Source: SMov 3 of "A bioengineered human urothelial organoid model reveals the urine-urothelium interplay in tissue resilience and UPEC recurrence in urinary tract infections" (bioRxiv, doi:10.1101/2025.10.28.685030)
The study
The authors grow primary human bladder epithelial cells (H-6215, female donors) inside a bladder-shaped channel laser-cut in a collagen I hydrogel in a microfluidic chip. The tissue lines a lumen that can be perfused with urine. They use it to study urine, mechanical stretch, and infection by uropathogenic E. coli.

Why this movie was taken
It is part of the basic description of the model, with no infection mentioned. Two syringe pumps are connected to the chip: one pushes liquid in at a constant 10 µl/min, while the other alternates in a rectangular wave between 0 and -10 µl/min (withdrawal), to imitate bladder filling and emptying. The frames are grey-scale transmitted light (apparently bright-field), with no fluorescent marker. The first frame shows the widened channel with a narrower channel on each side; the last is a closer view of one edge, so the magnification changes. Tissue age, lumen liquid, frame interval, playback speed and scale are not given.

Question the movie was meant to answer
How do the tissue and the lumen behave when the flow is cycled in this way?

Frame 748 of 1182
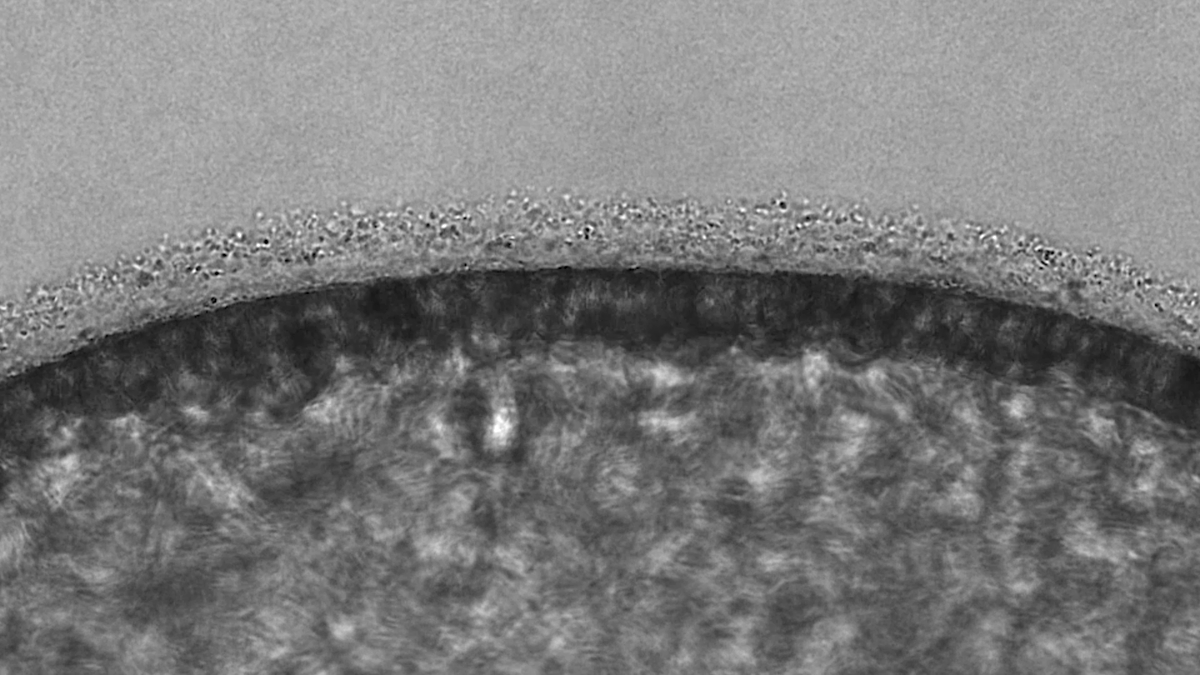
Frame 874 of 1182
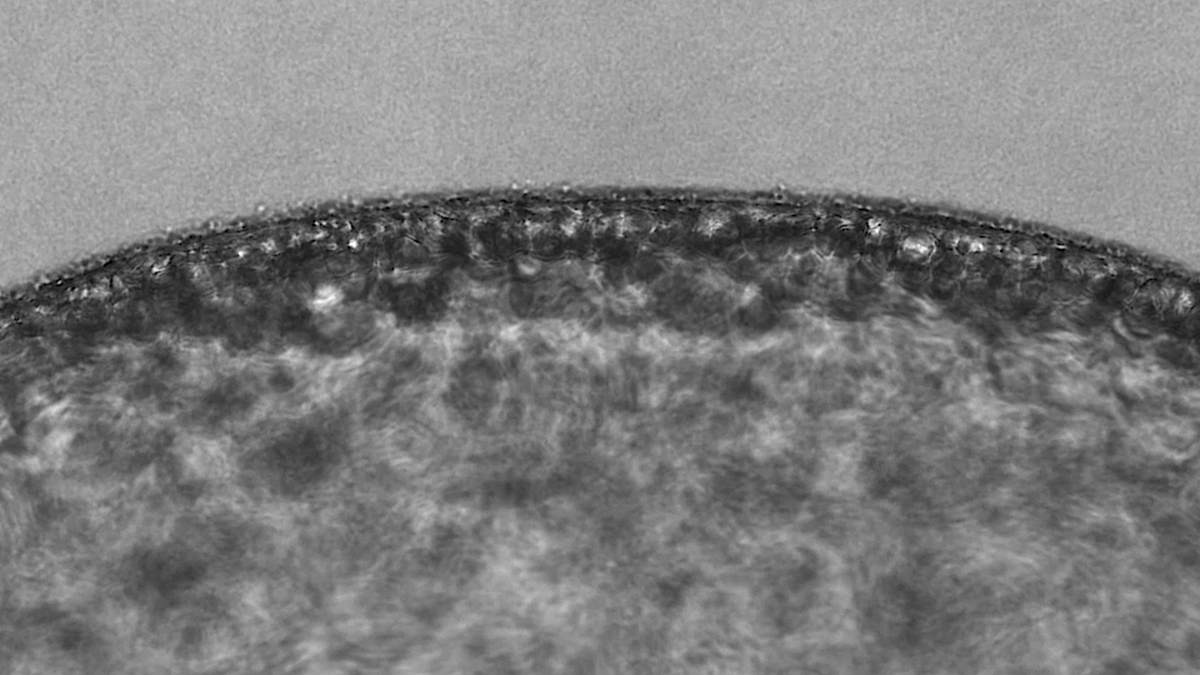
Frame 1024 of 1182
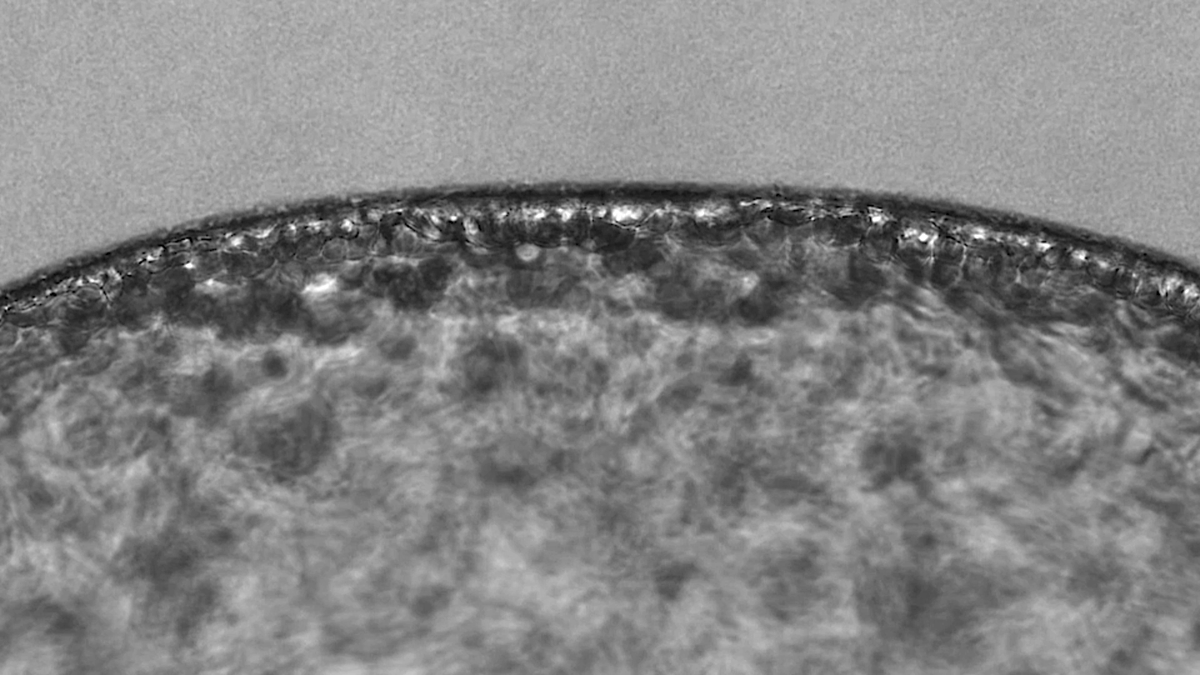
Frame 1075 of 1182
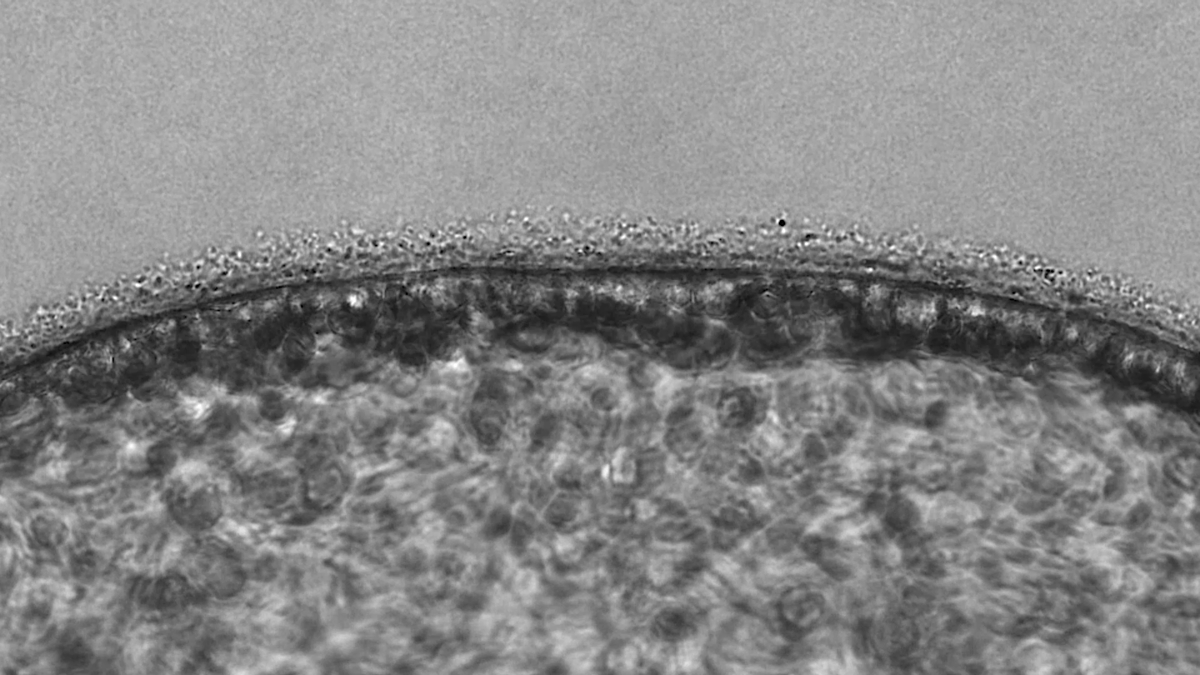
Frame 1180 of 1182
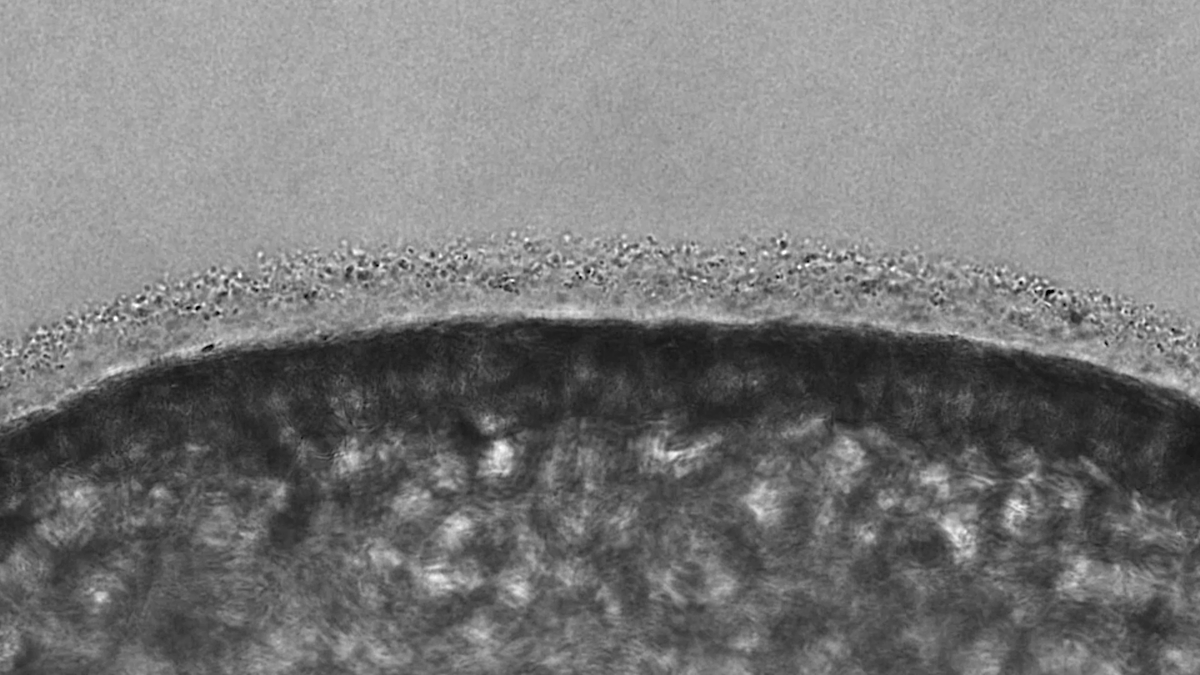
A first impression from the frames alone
At nearly the same wall position, the epithelium looks different while filling and while emptying. Seen: the basal edge at the chamber apex is at nearly the same place in frames 748 (filling) and 1075 (emptying). At 748 the lining is a dense band with blurred face-on cells and a wide rim. At 1075 it still shows separate cells and bright spots, face-on cells are crisp and rounded, and the rim is thinner. The wide view shows the same contrast between 151 and 472. The notes describe lag in the rim, but the lining also differs along the two paths. Inference: cells may regain height more slowly than the wall recoils, or floor and roof may be at a different depth for the same width. The latter would mean in-plane width is a poor measure of tissue strain.

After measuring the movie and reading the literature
Mini-bladder wall fills and empties by different routes
In the single fill-and-empty cycle filmed, when this lab-grown bladder wall returned to the same width while emptying, its lining, its face-on cells and the gel behind it looked different from how they had looked at that width while filling, and loss of focus is an unlikely cause.

The decisive tests could not be run: the movies contain no second cycle, pressure reading, depth section or hold. What follows describes one cycle of one device.

Within it, the first reader saw correctly. At width 530 px the edge-on lining is a third brighter and more textured on emptying, and face-on cells are crisper. The difference survives when the necks are matched too (frames 75 and 503). In 5 of 5 frames from 457 to 481 the face-on pattern matches other emptying frames (0.83-0.94) but none of 32 sampled filling frames above 0.60. Near full width the branches agree, and above about 560 px face contrast reverses sign, so the crisper-face claim covers only part of the range.

The reader's two examples are not independent: the close-up is a 2.85-fold enlargement of the wide recording. A splice at frames 567-569 makes the ending look closer to the start than it is, and playback timing changes near 305. The other two movies show no cycling.

Focus drift, the reader's stated refutation, is unlikely but not fully excluded. Contrast of gel grains beside the wall did not fall in 10 of 12 comparisons, although a two-pixel blur would cut it by 41%; their finest-scale share did fall slightly, in 10 of 12.

The grains also show that gel and tissue move out of step. On filling they first move outward together; then the edge advances about 70 px while the gel moves about 20, narrowing the rim. On emptying the gel recoils first. At edge +40 px the grains lie about 21 px further in, and the rim is thinner in 12 of 12 direct comparisons, though the two pairs nearest the reader's frame match weakly.

The cause is inference. Plotted against rim thickness, the loop in lining texture shrinks from 0.32 to 0.11 of its range, but its largest gap stays at 0.48, and the face does not follow the rim. A delayed, fluid-filled gel layer is plausible; its nature was not tested. Different lumen depth, the reader's proposal, is plausible only with overshoot or a changed cell surface, since filling never passes through the crisp view. Slow recovery of cell height is undecided: only 2 of 5 band-thickness pairs were usable.

The paper shows only stretched and unstretched ends and calls the movie a demonstration. The nearest paper opened, a bladder-chip, already expects viscoelastic relaxation after voiding. This is ordinary soft-tissue path dependence in a new setting. Its use is a caution: lumen width alone may not report tissue strain in this model.

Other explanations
1. Focus drift or refocus. Against: in-plane grain contrast did not fall in 10 of 12 comparisons. For: finest-scale share fell slightly in 10 of 12. The gel speck's constant contrast is a weak control because it is far out of focus. 0.08.
2. Splice or playback artefact. A splice exists at 567-569 and timing changes near 305; but branches agree near the top and no jump was seen across 433-485. 0.04.
3. Cells regain height slowly (reader). SEM end states show taller unstretched, flatter stretched cells. Projected dark band is 90 vs 84 and 87 vs 78 px in 2 of 2 usable pairs, thinner on emptying as predicted, but edges differ by 15 px and the inner limit depends on face brightness; the other 3 of 5 pairs could not be measured. Undecided; 0.3 as contributor.
4. Floor or roof depth differs at the same width (reader). For: face-on cells turn crisp over a broad area around 455-485. Against the simplest form: a depth moving one way between the end states should also pass the crisp plane during filling, but filling fine contrast falls smoothly and none of 32 sampled filling frames matches. Needs overshoot, changed cell surface, or unequal roof and floor motion. 0.45 as contributor.
5. Apex width mismatched to overall inflation. Necks are wider on emptying at chamber width 560 (189/194 vs 210/211 px), so partly true; loops persist against neck width and at doubly matched frames 75/503. 0.1 as sole cause.
6. Illumination: background differs by about 2% at most matched widths.

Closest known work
Nearest, opened: PMC8354636, a bladder-chip under linear strain. It says the epithelium, as a viscoelastic material, relaxes over the period after strain is removed. Same: lag after voiding is expected. Differs: epithelium on a stretched PDMS membrane, no gel-walled lumen, and no fill-versus-empty comparison at equal strain in the passages read; it also reports axial membrane drift at high strain.
Left as new: only the description, in one cycle, that lining, face-on cells and rim differ at matched lumen width in a gel-walled mini-bladder.
Opened at passages: PMC11774456, rat bladder filling from voided to full; folds flatten early. Same: early compliance from rearrangement. Differs: whole organ, no emptying path in the passages read.
Abstract only: PMC6205953, poroelastic collagen gels (same material class, no epithelium); PMC5454344, steady-state poroelastic cylinder with injection (similar geometry, no cycling); PMC5714996, fluid-driven monotonic and cyclic responses of collagenous membranes (different geometry).

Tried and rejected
Close-up as a repeat: rejected, same footage. First scale search was badly bounded; a check returned nothing. First speck measure was contaminated by lining, redone in a smaller box. First grain match had too small a search range for 123-151; replaced by chained and direct matching, one of four tracks lost and excluded. Frame 571 matching frame 1 at 0.977 looked like a closed cycle; rejected because of the splice. Lining thickness as a test of cell height: ambiguous. Rim thickness as the sole hidden state: rejected, the face loop persists or grows.

